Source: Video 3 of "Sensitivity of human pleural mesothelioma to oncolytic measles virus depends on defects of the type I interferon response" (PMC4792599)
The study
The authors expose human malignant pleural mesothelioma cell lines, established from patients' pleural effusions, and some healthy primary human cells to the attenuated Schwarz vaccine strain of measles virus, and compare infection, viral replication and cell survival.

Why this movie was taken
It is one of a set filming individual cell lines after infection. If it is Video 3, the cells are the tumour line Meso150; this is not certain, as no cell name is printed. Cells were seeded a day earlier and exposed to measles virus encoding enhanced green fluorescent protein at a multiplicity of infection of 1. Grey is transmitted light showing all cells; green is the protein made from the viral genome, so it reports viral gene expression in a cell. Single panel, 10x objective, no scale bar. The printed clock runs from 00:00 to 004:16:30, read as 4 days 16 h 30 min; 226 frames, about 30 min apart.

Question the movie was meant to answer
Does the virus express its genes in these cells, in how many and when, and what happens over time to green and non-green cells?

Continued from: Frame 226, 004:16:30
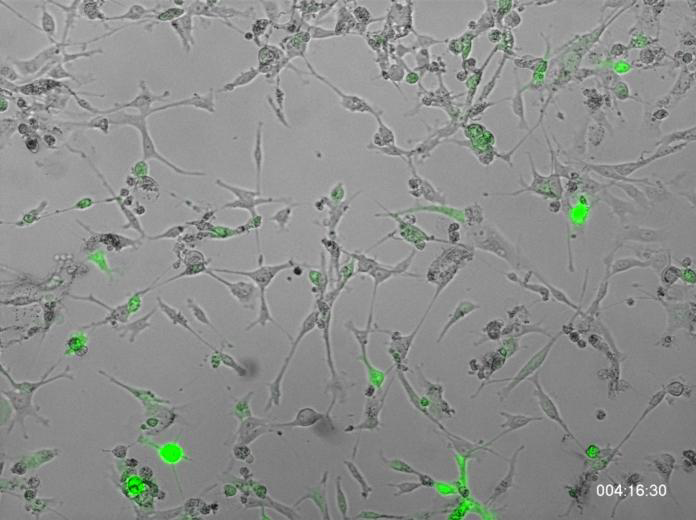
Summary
Vaccine measles virus copies its RNA in the cytoplasm, so GFP appears once viral expression has amplified enough. For the first 8 h these probable Meso150 cells crawl, divide and re-attach with no detectable GFP. Viral expression becomes detectable at about 14:00 and marks about a dozen cells by 22:30 and about twenty by 001:02:00. One infected cell probably divides at about 23:00–24:00, while GFP-negative neighbours fill the gaps. GFP passes abruptly into a touching negative cell at 001:05:00, and at 002:02:00–02:30 neighbours merge into a multinucleate syncytium at the left edge and a binucleate cell at lower right, probably through H and F. From about 001:13:00 some infected cells collapse, and from 001:18:00 others lose GFP within half an hour, probably as membranes rupture. The large syncytium dies this way at 002:16:30, exposing about eight nuclei. Through days 3 and 4 infected cells contract, sometimes re-spread, then fail one by one, while new, often faint, positive cells appear. Total GFP is highest during day 4 on the clock (003:03–003:23) and about a third lower at the end. By 004:16:30 gaps have reopened between narrow, stretched cells and granular remnants. Some cells still hold GFP, and some faint or negative cells remain spread.

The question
Largely answered for expression, partly for killing. The virus clearly expresses its genes: GFP is absent at 00:00 and 08:00, scattered at 001:17:00, and in more cells, many faint, at 002:22:30. Visible positives stay a minority, but the true infected fraction is unknown, because faint cells lie near threshold, fused cells share GFP and dying cells lose it. Many positive cells round, shrink and break up, and the syncytium ruptures while adjoining separate cells keep their GFP. The area covered by cells and debris peaks around 002:19–003:00 and falls only about a tenth by the end, so net loss is moderate. GFP-negative cells divide well into day 4, yet some also round, darken or retract. A companion film on the same clock, of unnamed cells with almost no GFP, stays confluent, but it is not known to be this line uninfected. Without that control, a death marker or tracking of every cell, viral killing is probable but unproven, and culture exhaustion could contribute.

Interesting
1. Infected cells contract and re-spread repeatedly over hours before abrupt GFP loss. Adhesion and actomyosin may fail intermittently before the membrane does; apoptosis is reported in other infected mesothelioma lines [PMC5609906]. I am confident of the cycles, not the cause. Test with actin and adhesion reporters, a caspase sensor and a membrane-impermeant dye, alongside uninfected cells.

2. Fusion occurs, but rarely: several negative cells at the left edge light up together at 002:02:00, their borders gone, and die together about 14 h later, while many infected cells touch neighbours for hours without merging. I am confident of the shared cytoplasm, unsure what limits fusion; CD46 level or surface H and F could. Test with membrane and nuclear labels, mixed two-colour cells, CD46 staining and a fusion-inhibitory peptide.

3. Onset and brightness differ widely, and some cells remain negative beside positive ones. Uneven entry, dose or interferon response could explain this. I am confident of the variation, unsure of its source. Test by staining CD46, viral N protein and an interferon-response marker in single cells, with and without JAK inhibition.

